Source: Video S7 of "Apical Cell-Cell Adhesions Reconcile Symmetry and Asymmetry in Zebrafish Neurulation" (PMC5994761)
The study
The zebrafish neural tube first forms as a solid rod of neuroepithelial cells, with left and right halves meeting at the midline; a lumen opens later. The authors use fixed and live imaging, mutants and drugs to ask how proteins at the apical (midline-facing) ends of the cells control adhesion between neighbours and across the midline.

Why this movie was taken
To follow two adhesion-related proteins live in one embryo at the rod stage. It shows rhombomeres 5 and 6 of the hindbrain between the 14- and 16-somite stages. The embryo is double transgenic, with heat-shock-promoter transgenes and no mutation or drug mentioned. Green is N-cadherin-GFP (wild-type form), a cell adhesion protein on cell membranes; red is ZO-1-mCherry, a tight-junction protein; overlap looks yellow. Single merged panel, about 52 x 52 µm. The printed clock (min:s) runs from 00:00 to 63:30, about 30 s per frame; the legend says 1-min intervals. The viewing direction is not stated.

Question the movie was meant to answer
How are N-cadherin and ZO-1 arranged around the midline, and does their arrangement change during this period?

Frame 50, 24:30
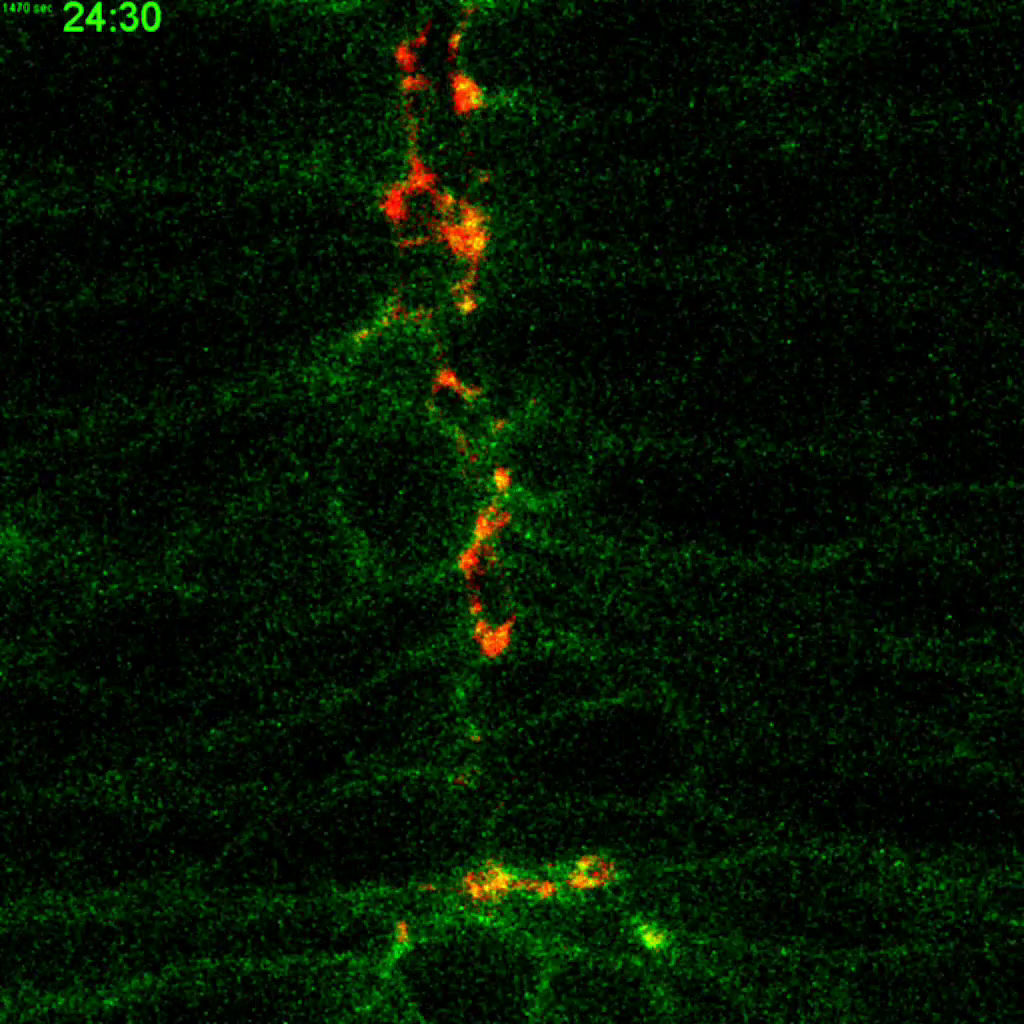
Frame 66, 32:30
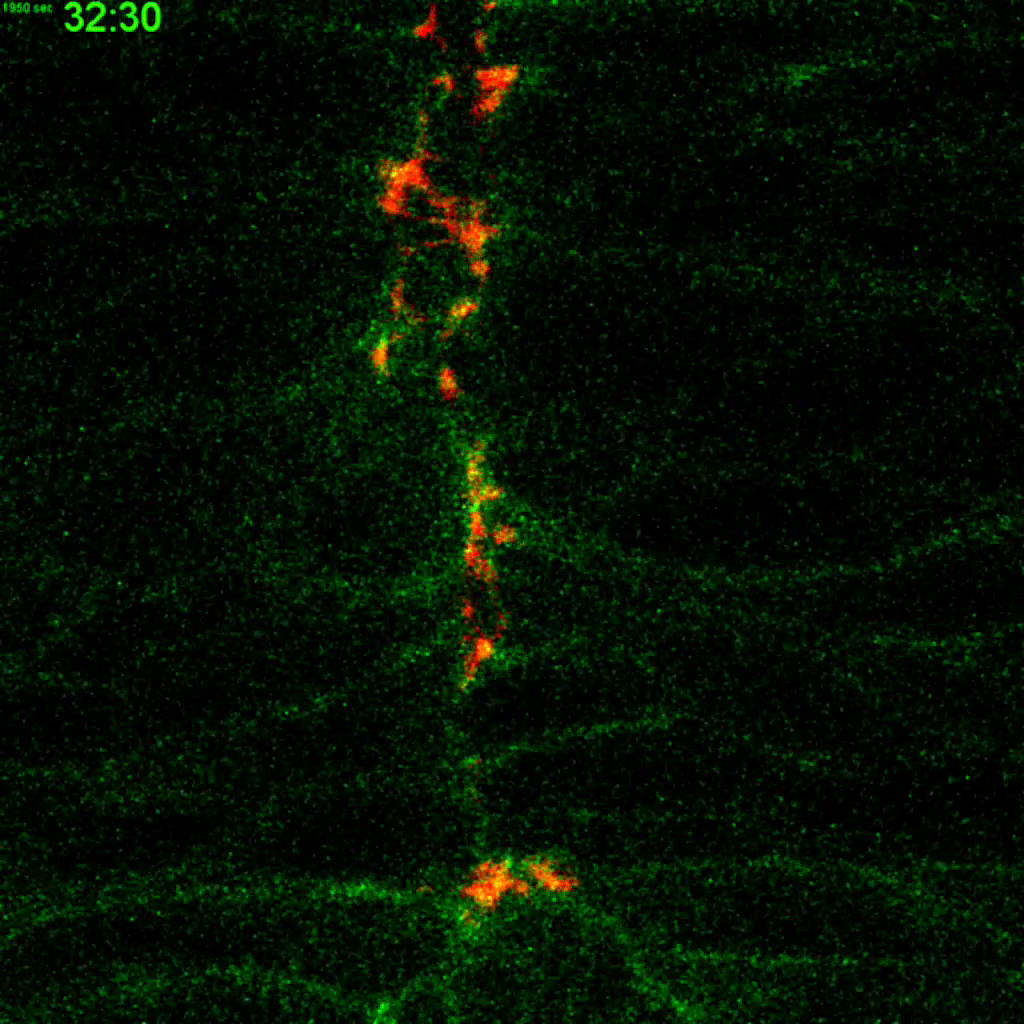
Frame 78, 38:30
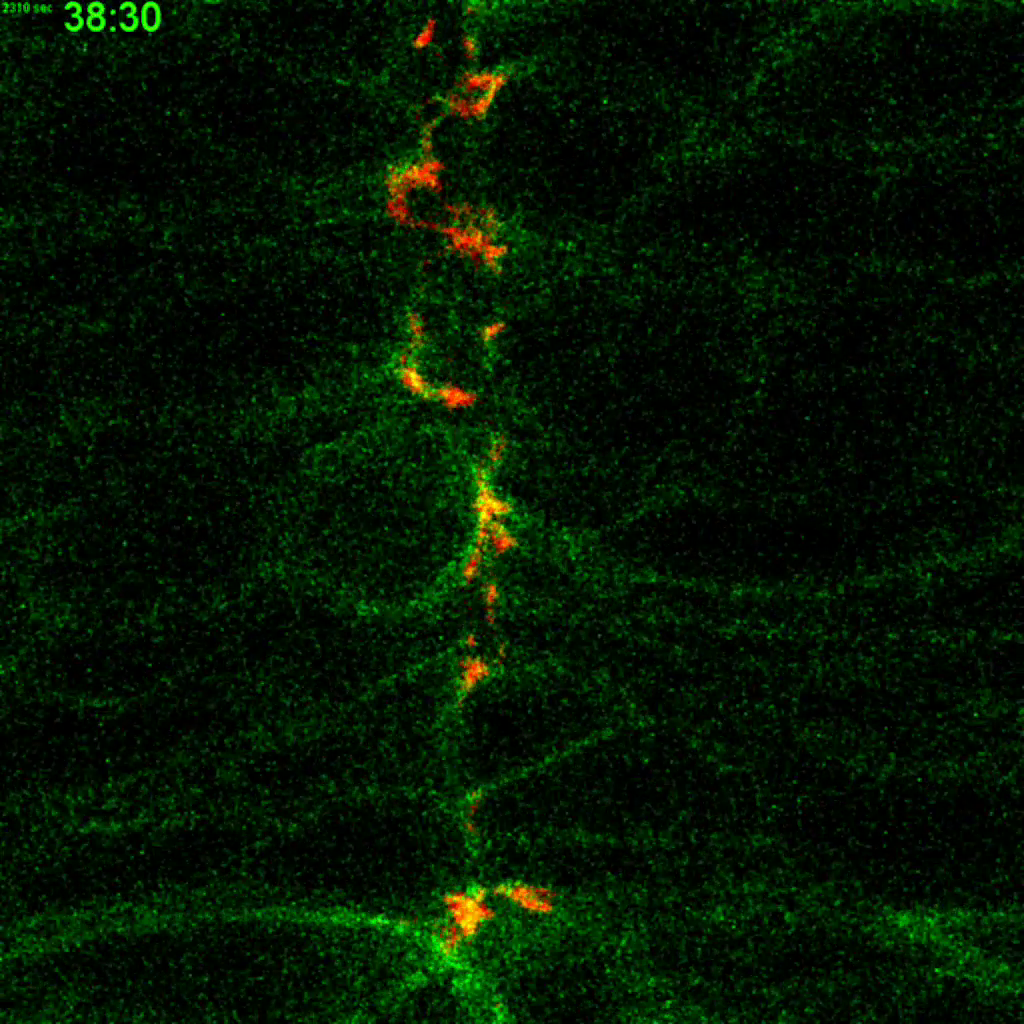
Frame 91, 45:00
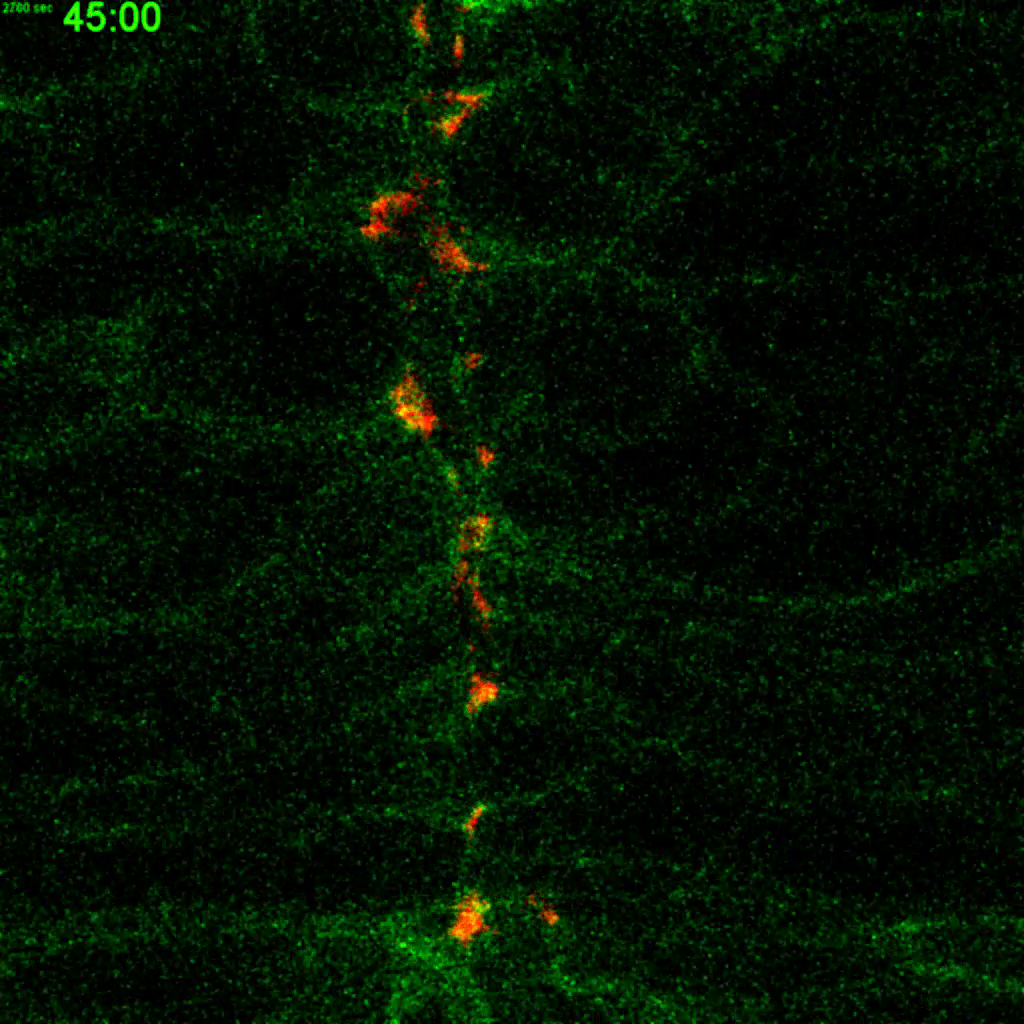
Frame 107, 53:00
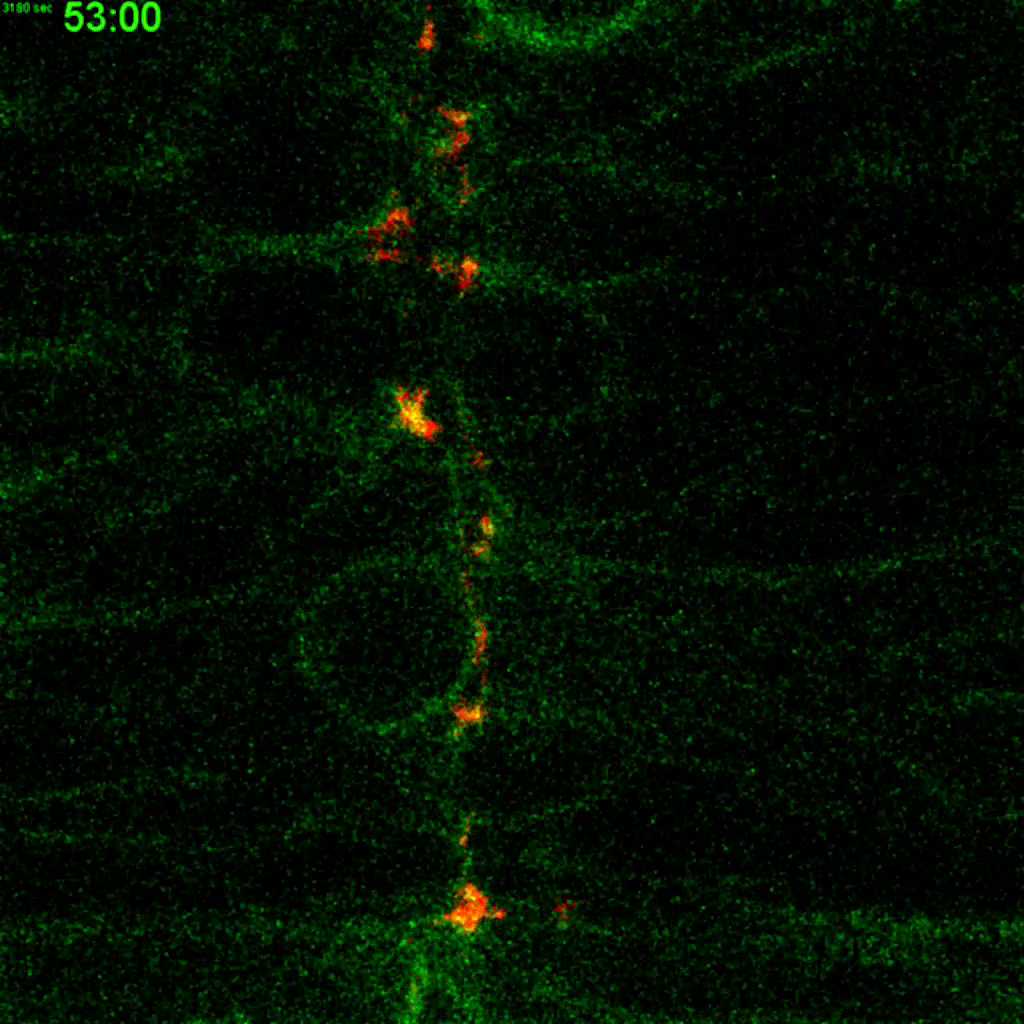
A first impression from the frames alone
Two kinds of midline contact: faces across the midline carry N-cadherin with little ZO-1, while ZO-1 sits in foci at corners and neighbour contacts. Seen: from about 21:00 a faint N-cadherin line spans a gap in the seam, with ZO-1 only as specks. One speck, where a lateral membrane meets the line, later grows into a short strand that persists to the end, while much of the line stays ZO-1-poor for about 40 min. The facing rounded cells at 50:30-53:00 likewise share faint N-cadherin, with ZO-1 only above and below them. Known: tight-junction scaffold normally accumulates at apical contacts between side-by-side neighbours. Inference: left and right cells may be held together by a separate, scaffold-poor N-cadherin adhesion, distinct from the ZO-1-bearing junctions between neighbours on one side. This would be a temporary adhesion suited to being released when a lumen opens. The red channel's weak signal could also hide low ZO-1.

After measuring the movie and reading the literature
Midline cell face lacks the tight-junction protein ZO-1
In one live zebrafish embryo, a stretch of membrane along the midline carries N-cadherin but no detectable ZO-1 for about 40 minutes; the source paper already reports that contacts across the midline have N-cadherin without ZO-1, and this movie alone cannot show which side's cells form the stretch.

What cannot be tested comes first. This movie has one plane and no left/right labels, so it cannot show that any membrane joins a left cell to a right cell. The claim kept is narrow: one ZO-1-free midline stretch, in one embryo.

That stretch is real. Below the middle cluster, a membrane line caps right-side cells, and ZO-1 sits where lateral membranes meet it. Tracing the seam gives a ZO-1-low run of 3.0-4.5 um in 10 of 10 windows from frame 43 to 128. The remaining red follows green as bleed-through would; after subtraction the face has -0.03 to -0.20 counts against 83-101 at foci. Clipping of the red display could still hide a very low level. A strand of ZO-1 builds up at a corner from about frame 73-79 and later merges with the far clump.

Several measurements go against the first reader. The rounded cells near 50:30 are separated by two bands about 2.5-3 um apart, not one contact. N-cadherin on the face exceeds the range of nearby lateral membranes in only 1 of 4 windows, so a dedicated N-cadherin adhesion is not shown. The gap did not arise at 21:00: it is there from frame 4, where a large cell straddled the midline and apparently divided, and it is widest up to frame 36. A recent midline division is therefore a serious cause or contributor. In the other embryo, a scan that detects the main-movie gap found three runs at one time point and none in 14 later windows, so no persistent repeat was found.

The general idea is the source paper's central result. With mosaic labelling, N-cadherin and beta-catenin but not ZO-1 are found on opposing apical surfaces at 14 somites. The authors name opposing and parallel apical adhesions, find no opposing structures in N-cadherin mutants, and show N-cadherin leaving opposing faces by 18 somites, retained when endocytosis is blocked. The modest N-cadherin on the face here would fit adhesions in decline, which is inference. A later paper describes contralateral adhesion release and N-cadherin in midline division furrows.

Verdict: partly confirmed observation; interpretation right in general on the paper's own evidence, only partly supported by this movie; already published. What remains is a single live example, so interest is low.

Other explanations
1. Gap left by a midline-crossing division, about 28% as the main cause and compatible with the first reading. For: a large oval cell straddled the midline exactly here at frames 1-6, two round profiles followed by frames 11-15, with an N-cadherin/ZO-1 speck between them; the gap is present from frame 4, is widest around then to frame 36, and later narrows; a later paper describes Cdh2 in such furrows and offset sisters attached at corners. Against: it outlasts the rounded profiles by tens of minutes; lineage cannot be followed in one plane.
2. A lateral membrane of one side, cut along the midline, about 13%. For: same N-cadherin and R/G as lateral membranes. Against: it runs along the midline, continues the seam and caps right-side cells.
3. Clipping, bleaching or focus artefact, about 4%. For: red clipped near black. Against: averaging still detects bleed-through of 1-2 counts, and bright foci flank the gap in the same frames.

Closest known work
PMC5994761 (source, opened): nearest. Same claim of an N-cadherin, ZO-1-free cross-midline adhesion that dissolves before lumen opening, with mosaic labelling, staining and immuno-EM. Left as new: only a live, single-plane example of one such stretch.
PMC7774892 (opened by passages): contralateral adhesions released while ipsilateral belts form; Cdh2-GFP enriched in the C-division furrow; sisters offset and attached at corners. Same contact classes and close to rival 1; the passages read give no ZO-1:N-cadherin ratio by contact.
PMC3623869 (abstract opening only): timing of rod polarisation; background.

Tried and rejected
Low ZO-1 on the face: the residual matches green-correlated signal. N-cadherin enrichment on the face: above lateral range in only 1 of 4 windows. Second site as one shared contact: two bands. Repeat in the other embryo: two automatic searches, no persistent gap; the band scan works on the main movie, but the other movie has different pixel sampling and display, so this negative is moderate. Gap starting at 21:00: contradicted, present from frame 4. Repeated frames: none flagged.

